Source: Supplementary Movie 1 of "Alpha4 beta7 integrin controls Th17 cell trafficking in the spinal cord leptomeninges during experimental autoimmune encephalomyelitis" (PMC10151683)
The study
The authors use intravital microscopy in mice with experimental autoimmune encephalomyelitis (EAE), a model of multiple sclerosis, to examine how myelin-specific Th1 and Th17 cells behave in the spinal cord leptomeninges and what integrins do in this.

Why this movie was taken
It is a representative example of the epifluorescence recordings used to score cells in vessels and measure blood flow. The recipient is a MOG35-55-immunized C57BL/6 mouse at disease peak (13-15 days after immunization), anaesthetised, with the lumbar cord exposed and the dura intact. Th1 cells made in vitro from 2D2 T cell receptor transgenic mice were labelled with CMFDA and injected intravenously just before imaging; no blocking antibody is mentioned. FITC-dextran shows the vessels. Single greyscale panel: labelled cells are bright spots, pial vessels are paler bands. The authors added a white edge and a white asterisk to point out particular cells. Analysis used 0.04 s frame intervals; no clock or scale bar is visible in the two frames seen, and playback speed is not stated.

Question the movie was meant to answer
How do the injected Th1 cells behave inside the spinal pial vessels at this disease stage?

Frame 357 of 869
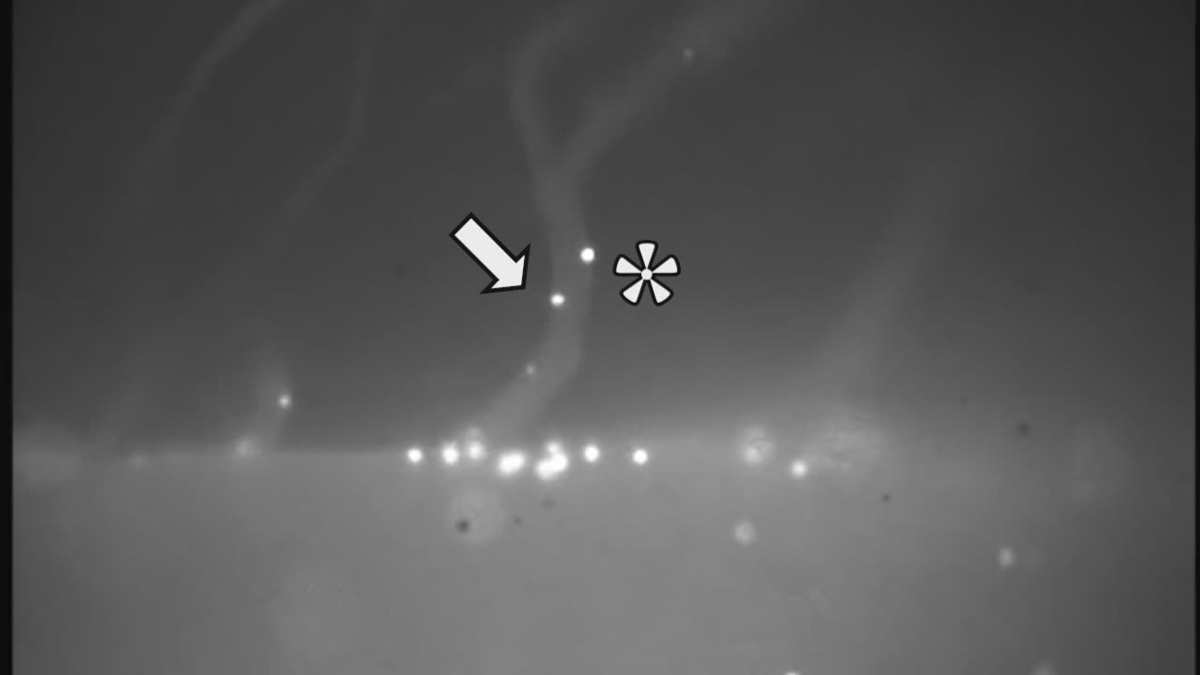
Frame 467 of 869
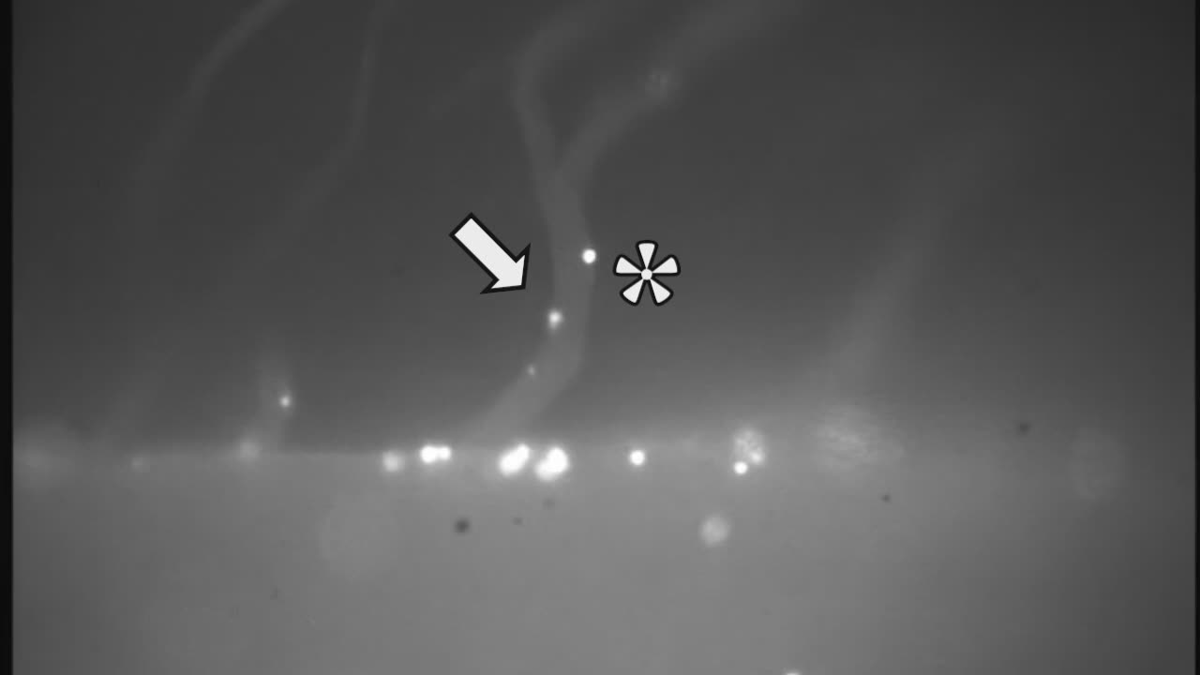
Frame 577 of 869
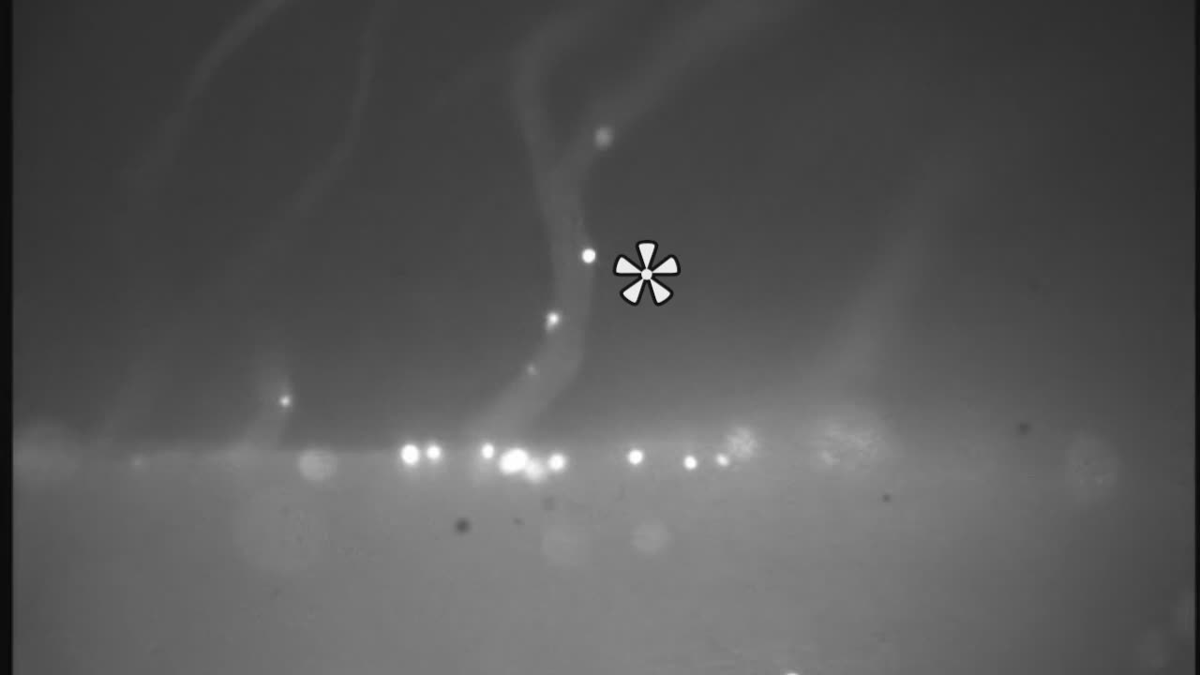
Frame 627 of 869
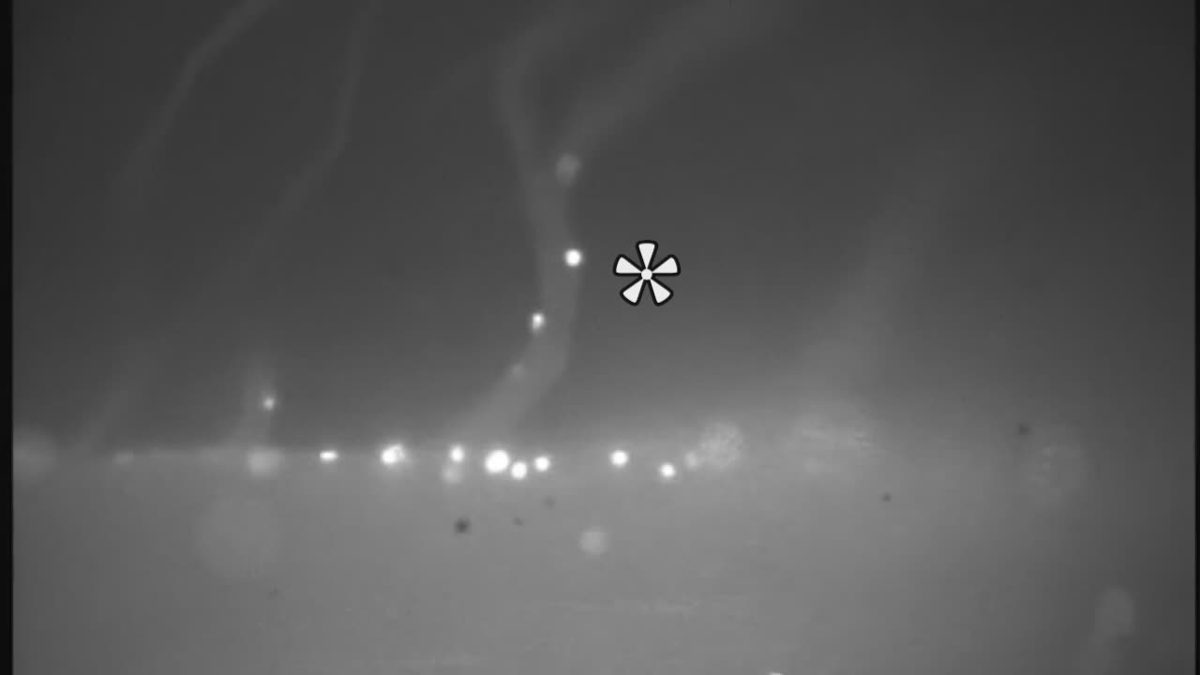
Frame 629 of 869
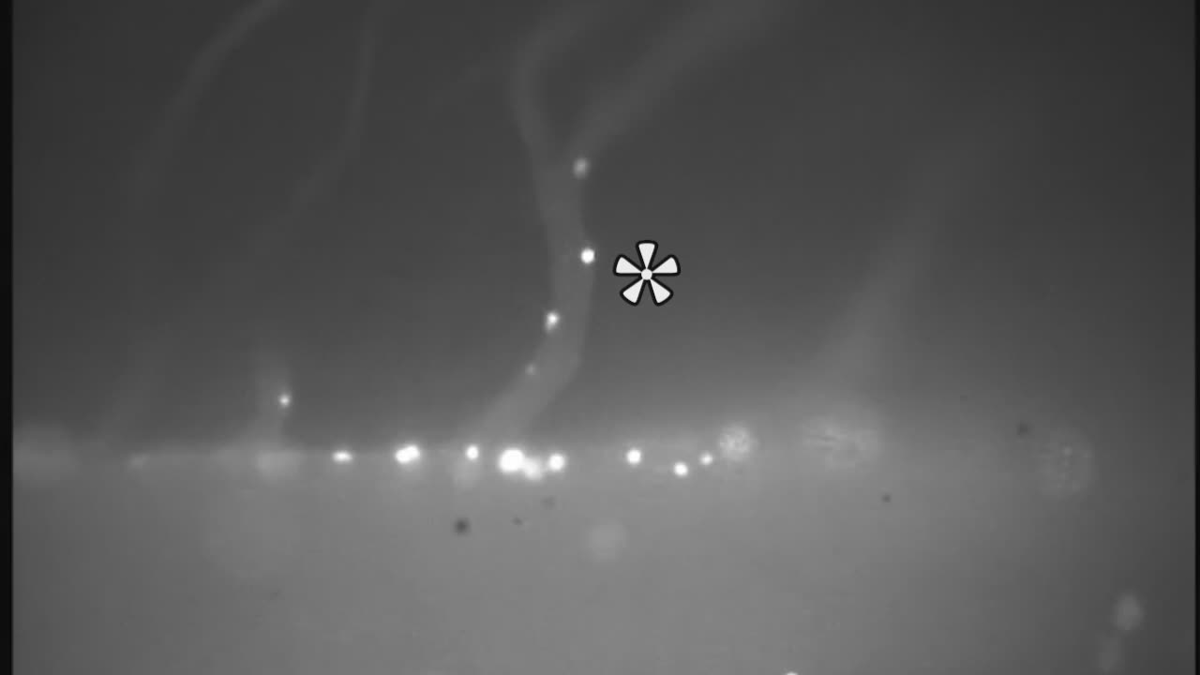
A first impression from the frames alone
A slow roller changes shape, slips in a burst, then holds to the end of the movie. Seen: the arrow cell slips in small steps, becomes uneven and drawn out around frames 397-447, makes its largest slip by about frame 472, then keeps its distance from the asterisk cell to frame 869 to within a small fraction of a diameter, about 16 s. A small downstream tail persists through focus changes. The authors' arrow fades around frame 472, just as the slip ends, so scoring the cell once as a roller would miss its later hold. Inference: a rolling-to-arrest switch, perhaps by integrin activation or entry into a ligand-rich patch. The lasting shape asymmetry may be early polarisation, a trailing attachment turned by flow, or a membrane structure ahead of the cell. Any residual drift is near the measurement limit and could be slow crawling.

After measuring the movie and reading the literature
A lopsided T cell rolls over, then stops
One injected T cell on a spinal cord vein wall turns by about half a turn during two short bursts of movement, ends with a small tail pointing downstream, and then barely moves for the last 15-16 seconds of the film.

The sequence the first reader described is real in one cell. Against two landmarks it advances 7-8 px in frames 325-367, pauses, advances 14-15 px in 415-481, then moves only 1-2 px between 501 and 801. Tracking only the bright core, so that the tail cannot fake a shift, gives 8.0, 1.8, 14.2 and 1.2 px. The downstream tail is absent before frame 325 and present in all 164 measured frames of the hold. The reader's reference cell slides 6-9 px early on and is reliable only after about frame 200.

Tools add something the stills hid. During both bursts the cell turns, by 90 and 97 degrees, with almost no turning in the pause or the hold. The tail is first clear on the lumen side and is carried downstream. The sense is right for rolling on the left wall. A second slow cell on the opposite wall turns the other way in 14 of 15 steps.

Several tests narrow this. In frames 1-320 the arrow cell moves about 18 px with only some 30 degrees of turning. Its step-by-step link between turning and movement is no better than 4 of 20 shifted controls. The asterisk cell drifts without turning, and a fourth cell is too round to judge; so 2 of 4 slow cells turn visibly. Effective rolling radius is 5.1 px in one burst and 8.4 in the other, and larger in the second cell, so slipping is mixed in. Early saturation may hide some turning. I therefore claim turning only for these two bursts and the second cell, not for rolling Th1 cells in general.

Why the cell stops is untested. The hold lasts 15-16 s if playback is 25 frames per second, below the authors' 30 s arrest rule; an earlier pause ended in a slip, and the film stops too soon. Residual creep, 0.09-0.21 px/s, is within landmark uncertainty. Population data show that blocking LFA-1 or alpha4 lowers Th1 rolling and arrest at peak, making integrins plausible without testing this event.

The paper labels cells in this movie as rolling or adhering and plots percentages; its figures and tables for this experiment show no such track. The nearest work saw jumps, and front structures turning with the rolling cell, in neutrophils in a chamber; single T cells going from rolling to arrest in vivo are also known. What remains new is one track in another vessel bed. Other movies cannot test it.

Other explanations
1. Stable rolling-to-arrest switch by integrin activation or a ligand-rich patch (about 35% that the stop is a stable arrest; can coexist with rolling). For: 3 degrees of turning and 1-2 px in frames 501-801. Against: an earlier pause of about 2 s was followed by the largest slip; only 15-16 s seen; cause untested.

2. Flexible lobe swung downstream by flow on a cell that mostly slides (about 22%, raised after the new test). For: early movement without clear turning; final direction downstream; tail brightens. Against: the body axis already turned 90 degrees in 325-367, before the tail was clear; the second cell's body turns too.

3. Early polarisation or slow crawling (about 15%). For: persistent lobe; creep of 0.09-0.21 px/s is of the order of reported crawling, 5-15 um/min (PMC5387098), if a pixel is just under 1 um (inferred from vessel width). Against: the landmarks disagree by as much.

4. Loaded trailing tether (under 5%). Against: the tail ends downstream, having moved through the lumen side. A front sling is not excluded, but a thin thread should hold little cytoplasmic dye (inference).

5. Attached fragment or second dim cell (about 5-8%). Against: no object waits at the stopping place; integrated brightness does not step up (0.75 to 0.71 of asterisk).

6. Focus, saturation or drift artefact for the whole sequence (under 3%): two landmarks and core tracking agree. Saturation could hide early asymmetry and early turning.

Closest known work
Nearest: PMC4928115 (opened, passages). Neutrophils on P-selectin in a side-view chamber: tether breaks give micro-jumps, cells are elongated, and the sling in front turns with the rotating cell; it cites earlier work that Th1 cells form tethers and slings. Same: jumps and a structure carried to the front by rotation. Differs: in vitro, neutrophils, thin threads resolved.

PMC11271479 (opened, passages): single T cells go from about 55 um/s rolling to arrest within 10 s in skin venules, with LFA-1 readout. Same: rolling to arrest in vivo. Differs: skin, much faster start, molecular readout.

PMC5387098 (opened, passages): 2D2 T cells in cervical cord vessels in EAE; arrest >=20 s; crawling 5-15 um/min; cites cord rolling at about 18 um/s.

PMC3656870 (opening only): tether-anchored monocyte stops on VCAM-1.

Left as new: one visible turning-and-stopping track of a Th1 cell in a spinal pial vein, with a second turning cell.

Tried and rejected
First tracking used wrong coordinates and was discarded. One registration script failed and its replacement drifted by several px in frames 500-650, so local landmarks were used. A brightness dipole was biased by vessel background. Fast-cell streaks could not be paired between kept frames, so playback rate is unproven. Second-cell tracking failed at first and is blind before about frame 667. The claim that rotation follows movement throughout was tested and dropped. A fourth, early slow cell was too round (anisotropy mostly 0.02-0.12) to test. Searches for leukocyte rotation or shape during rolling gave no closer in vivo match.

